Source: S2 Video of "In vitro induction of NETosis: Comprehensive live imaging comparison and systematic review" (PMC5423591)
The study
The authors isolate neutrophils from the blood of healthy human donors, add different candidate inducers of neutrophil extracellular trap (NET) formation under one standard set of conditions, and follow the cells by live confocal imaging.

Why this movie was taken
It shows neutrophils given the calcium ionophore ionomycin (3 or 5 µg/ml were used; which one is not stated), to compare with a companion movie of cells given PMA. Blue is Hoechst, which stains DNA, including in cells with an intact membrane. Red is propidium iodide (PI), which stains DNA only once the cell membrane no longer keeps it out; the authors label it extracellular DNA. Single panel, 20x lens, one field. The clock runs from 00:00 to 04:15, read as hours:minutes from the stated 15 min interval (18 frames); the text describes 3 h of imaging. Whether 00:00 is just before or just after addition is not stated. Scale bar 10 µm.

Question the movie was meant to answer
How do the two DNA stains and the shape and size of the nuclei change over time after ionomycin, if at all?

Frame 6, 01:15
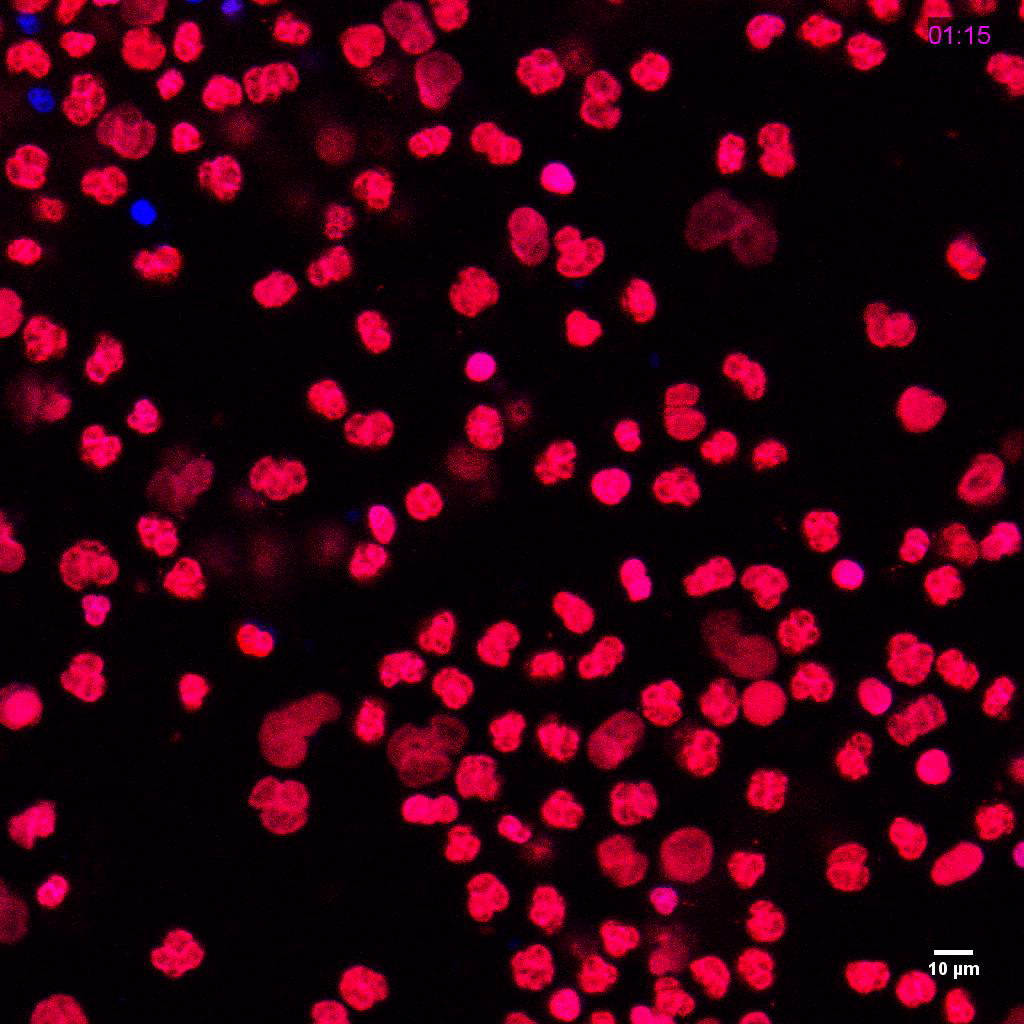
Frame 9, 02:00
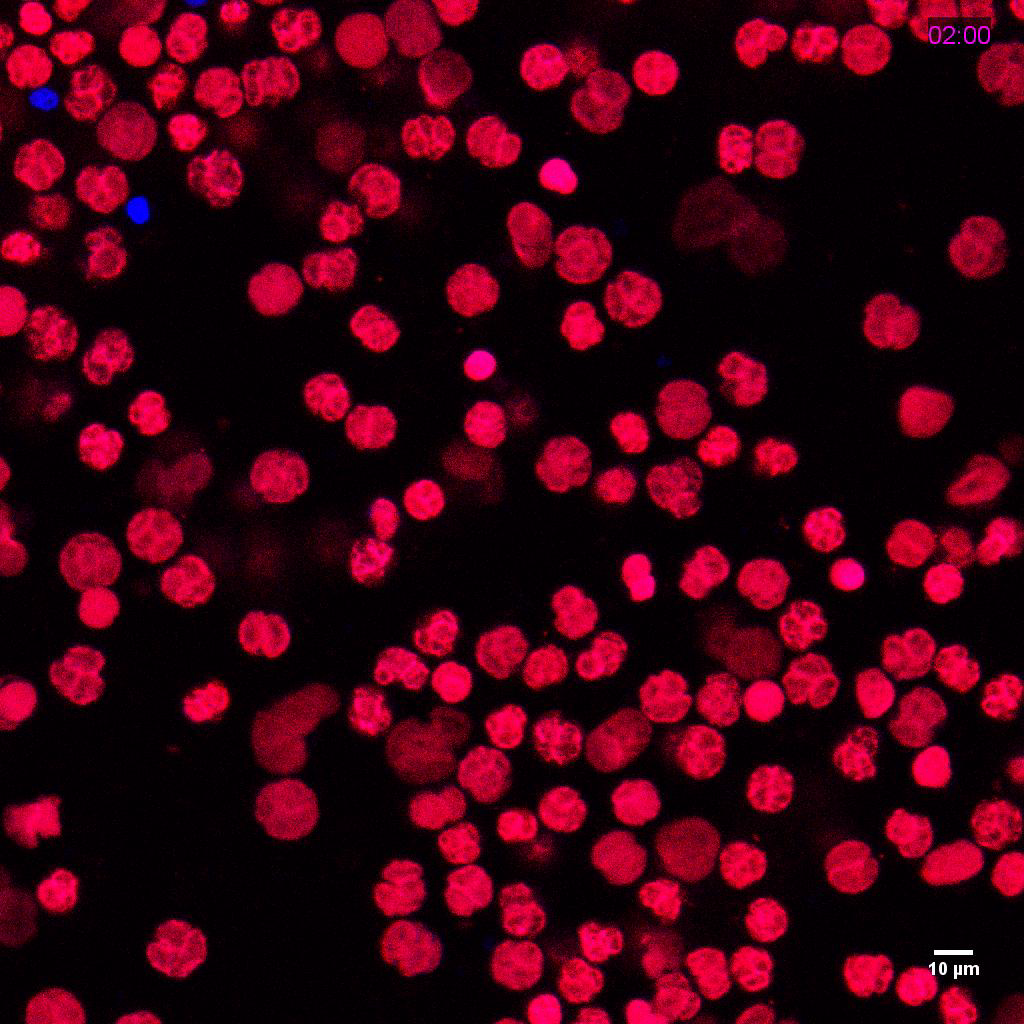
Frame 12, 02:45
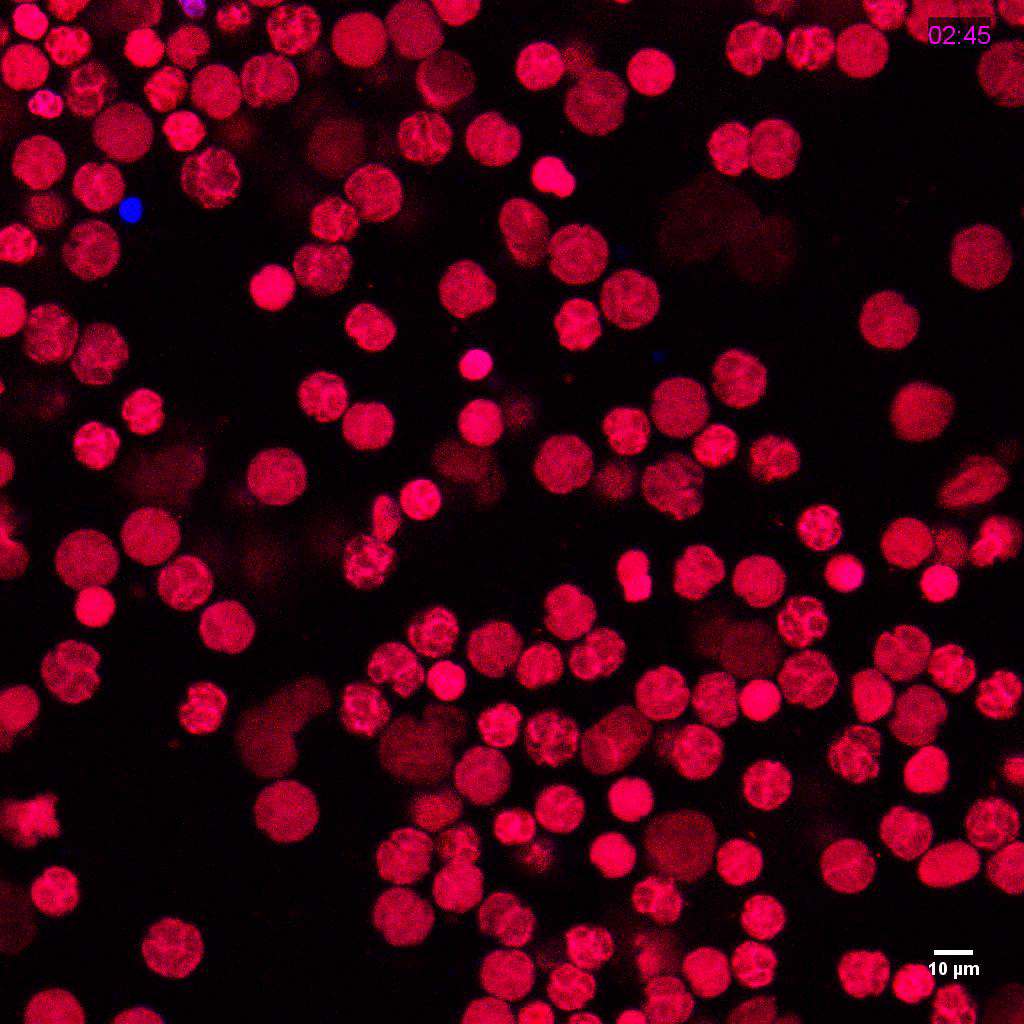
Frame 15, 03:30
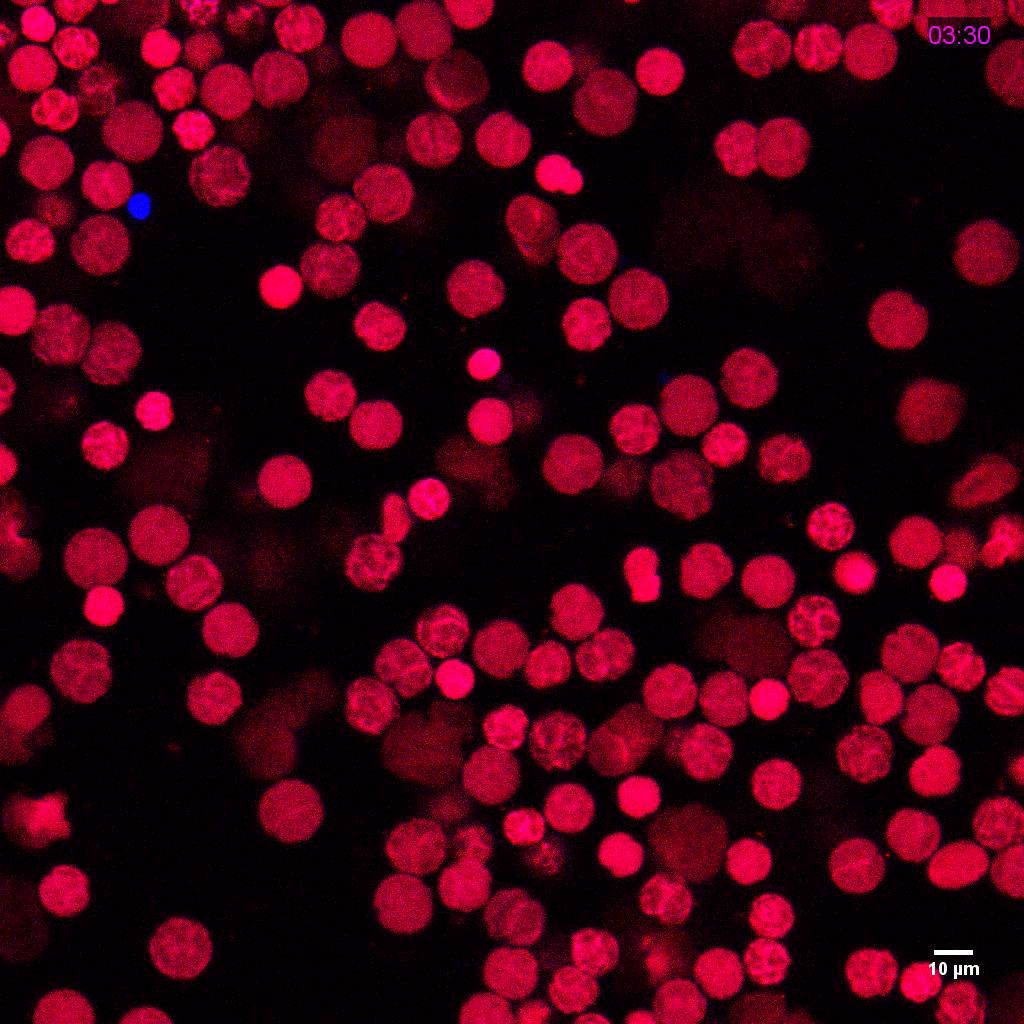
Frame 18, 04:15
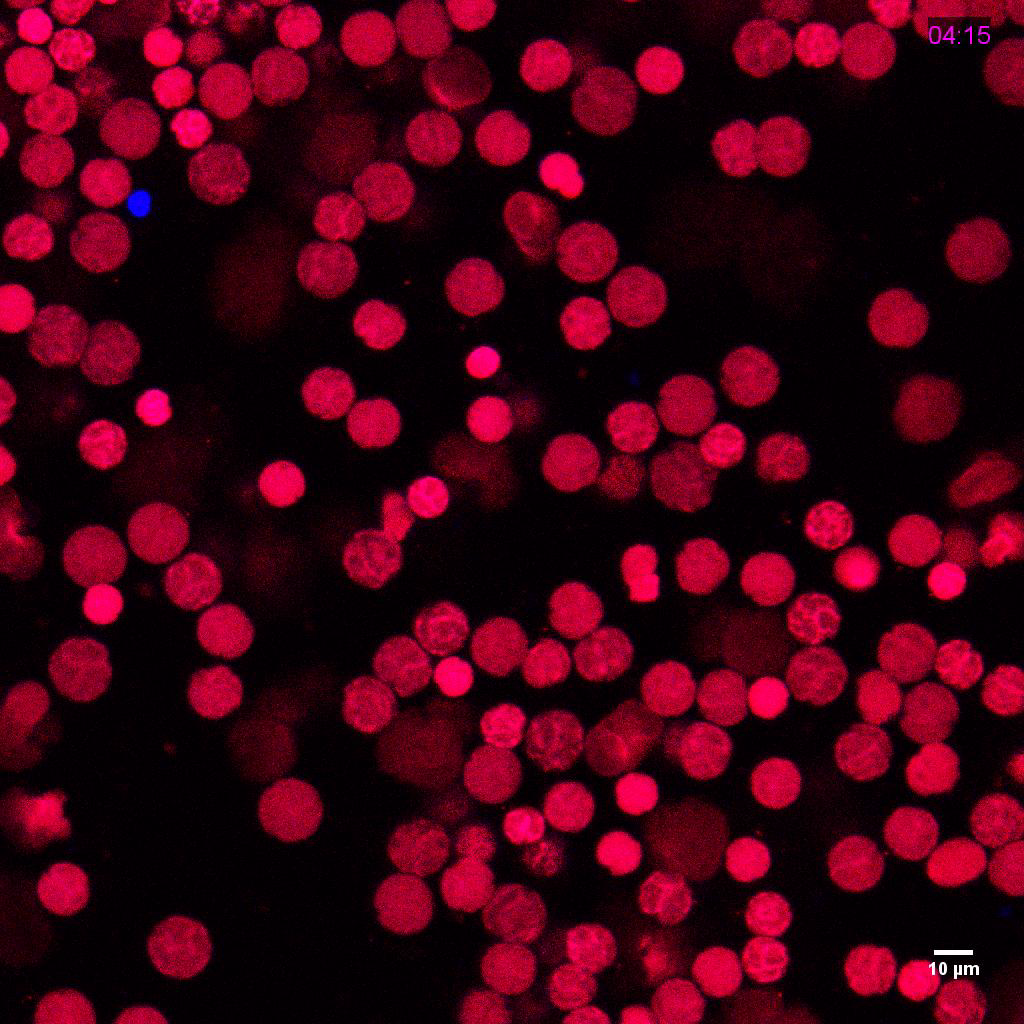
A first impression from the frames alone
One contracted, stable nucleus is abruptly replaced by a diffuse PI cloud. Seen: the nucleus is compact and bright through 04:00; at 04:15 a dim, soft-edged patch about 20 by 30 µm lies close to its site while neighbours hardly change. The notes estimate similar total PI before and after. Inference: chromatin held by some remaining barrier spread suddenly, hours after the plasma membrane began admitting PI. This would separate permeabilization, decondensation and DNA release into three steps. It is one event in the final frame, so detachment and loss of focus remain possible.

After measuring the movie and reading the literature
One dead cell's DNA suddenly bursts into cloud
In 1 of 97 bright nuclei followed across the last interval of an ionomycin movie, a nucleus whose cell had been leaky for more than three hours was replaced within 15 minutes by a diffuse DNA cloud about four times larger, probably a late but otherwise ordinary release of DNA.

Limits first. This is one event, in 1 of 97 bright nuclei, in the last frame and one optical plane. The decisive tests, a z-stack or a later frame, cannot be run. The available intensity test is indecisive: red in a fixed window falls 16%, with the earlier nucleus one-third saturated, and Hoechst falls 58%. Nuclei that visibly disperse also lose section signal (Hoechst -44% in a pair in this movie over 14 frames; red -38% in a PMA nucleus in one interval), so the loss neither proves nor refutes dispersal.

What is seen is clear. A nucleus that was bright and sharp at 04:00 is gone at 04:15, and a dim cloud of about 31 x 20 µm covers and extends beyond its site. It is the only large change in the field. The nucleus was PI-bright at 00:45, swelled to 145 µm2 by 02:00, contracted to about 105 µm2 by 03:00 and stayed there for an hour. The cloud covers 407 µm2 at half-maximum. PI entry came at least 195 min earlier; the replacement took 15 min or less.

Dispersal is the best explanation, at about 80%. The cloud is elongated and flat-topped, unlike a defocused sphere, and the nuclei I viewed that left their place moved intact and left no cloud. In the PMA movie three round nuclei became similar clouds in one step; one was PI-bright for four frames first.

The three-step reading is partly supported. This cell shows PI entry, swelling and late dispersal as separate events. That a barrier gave way is untested, since nothing but DNA is labelled. Published lamin B1 loss within 2 h of ionomycin makes an intact lamina an unlikely restraint (PMC6817590). Contraction does not predict bursting: 4 of 5 contracted nuclei were whole at the end. Light damage cannot be excluded.

The source paper reports PI entry before DNA release, but as slow leakage over 3 h. Its Fig 5A has a faint, undiscussed PI patch from 30 min, with panels too far apart to show how it arose; Fig 2 and Table 3 have no ionomycin data. The nearest opened paper, PMC6138659, already describes sudden rupture after chromatin swelling, including with calcium ionophore; cloud-type release and long-lived PI-stained ionomycin cells are also in print. What is left as new is one cell's full sequence. The most relevant paper, PMC7132277, could not be opened. I score it as a new case of a known kind.

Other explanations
1. Detachment or loss of focus of an intact nucleus (about 12%). For: single plane, last frame, nuclei move sideways, Hoechst falls 58%. Against: 96 of 97 nuclei remain; moved nuclei that I viewed stayed sharp and left no cloud; shape elongated and flat; similar conversions in PMA.
2. Nucleus left and an unrelated cloud drifted in (about 5%). For: 5 µm centroid shift. Against: no cloud next to the site in frames 10-17.
3. Light damage or handling triggered the burst (about 10%, compatible with the best explanation). Against: 1 of 97 nuclei. Untested.
4. Compression or splice artefact (under 1%): neighbours are continuous.
5. Contraction causes bursting: not supported. Of five real contractions viewed, 1 burst and 4 did not by frame 18 ((852,619), (793,636), (408,153), (483,281)).

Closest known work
Nearest: PMC6138659 (Neubert 2018, passages opened): chromatin expands to the cell membrane, the membrane ruptures, the NET is released; PMA, LPS and calcium ionophore. Same: sudden release after a held phase. Differs: no cell PI-positive for hours before bursting and no nuclear re-contraction in the passages read.
PMC10418979 (passages opened): fixed cells, A23187 and PMA; 'shoot' and 'cloud' ejection, the cloud arising when membranes are already destroyed. Same final form; no single-cell time course.
PMC7366688 (passages opened): ionomycin with fibrinogen; most cells PI-stained at 270 min 'though had not disintegrated'. Same: leaky cells that keep their DNA; later bursting not described.
PMC6817590 (passages opened): marked lamin B1 loss within 2 h of ionomycin; argues against an intact lamina as the restraint.
PMC5423591 (source, opened): PI entry, then slow leakage.
PMC5529471 (opened for ionomycin terms): nothing on this event.
PMC7132277 (Thiam 2020): not in the open collection, not read; from memory only, it orders permeabilization, envelope rupture and release.
Left as new: one nucleus followed through PI entry, swelling, contraction, an hour's hold and abrupt dispersal.

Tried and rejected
- General drift, focus change or splice: rejected.
- Other abrupt losses in the ionomycin movie: hits in frames 6-17 are moved nuclei or an edge object. Hits before frame 6 are confounded by shifts of up to 14 px and were not counted.
- The pair near (240,720) as a second burst: it spreads and fades gradually from frame 4 to 18, so slow dispersal.
- Contraction predicting bursting: 9 of 108 tracks end below 0.8 of peak area, several of them segmentation errors; 1 of 5 real contractions burst.
- Signal conservation as proof: dropped, because known dispersals lose signal.
- Full count of PMA conversions: not made; haze and crowding confuse the automatic list.

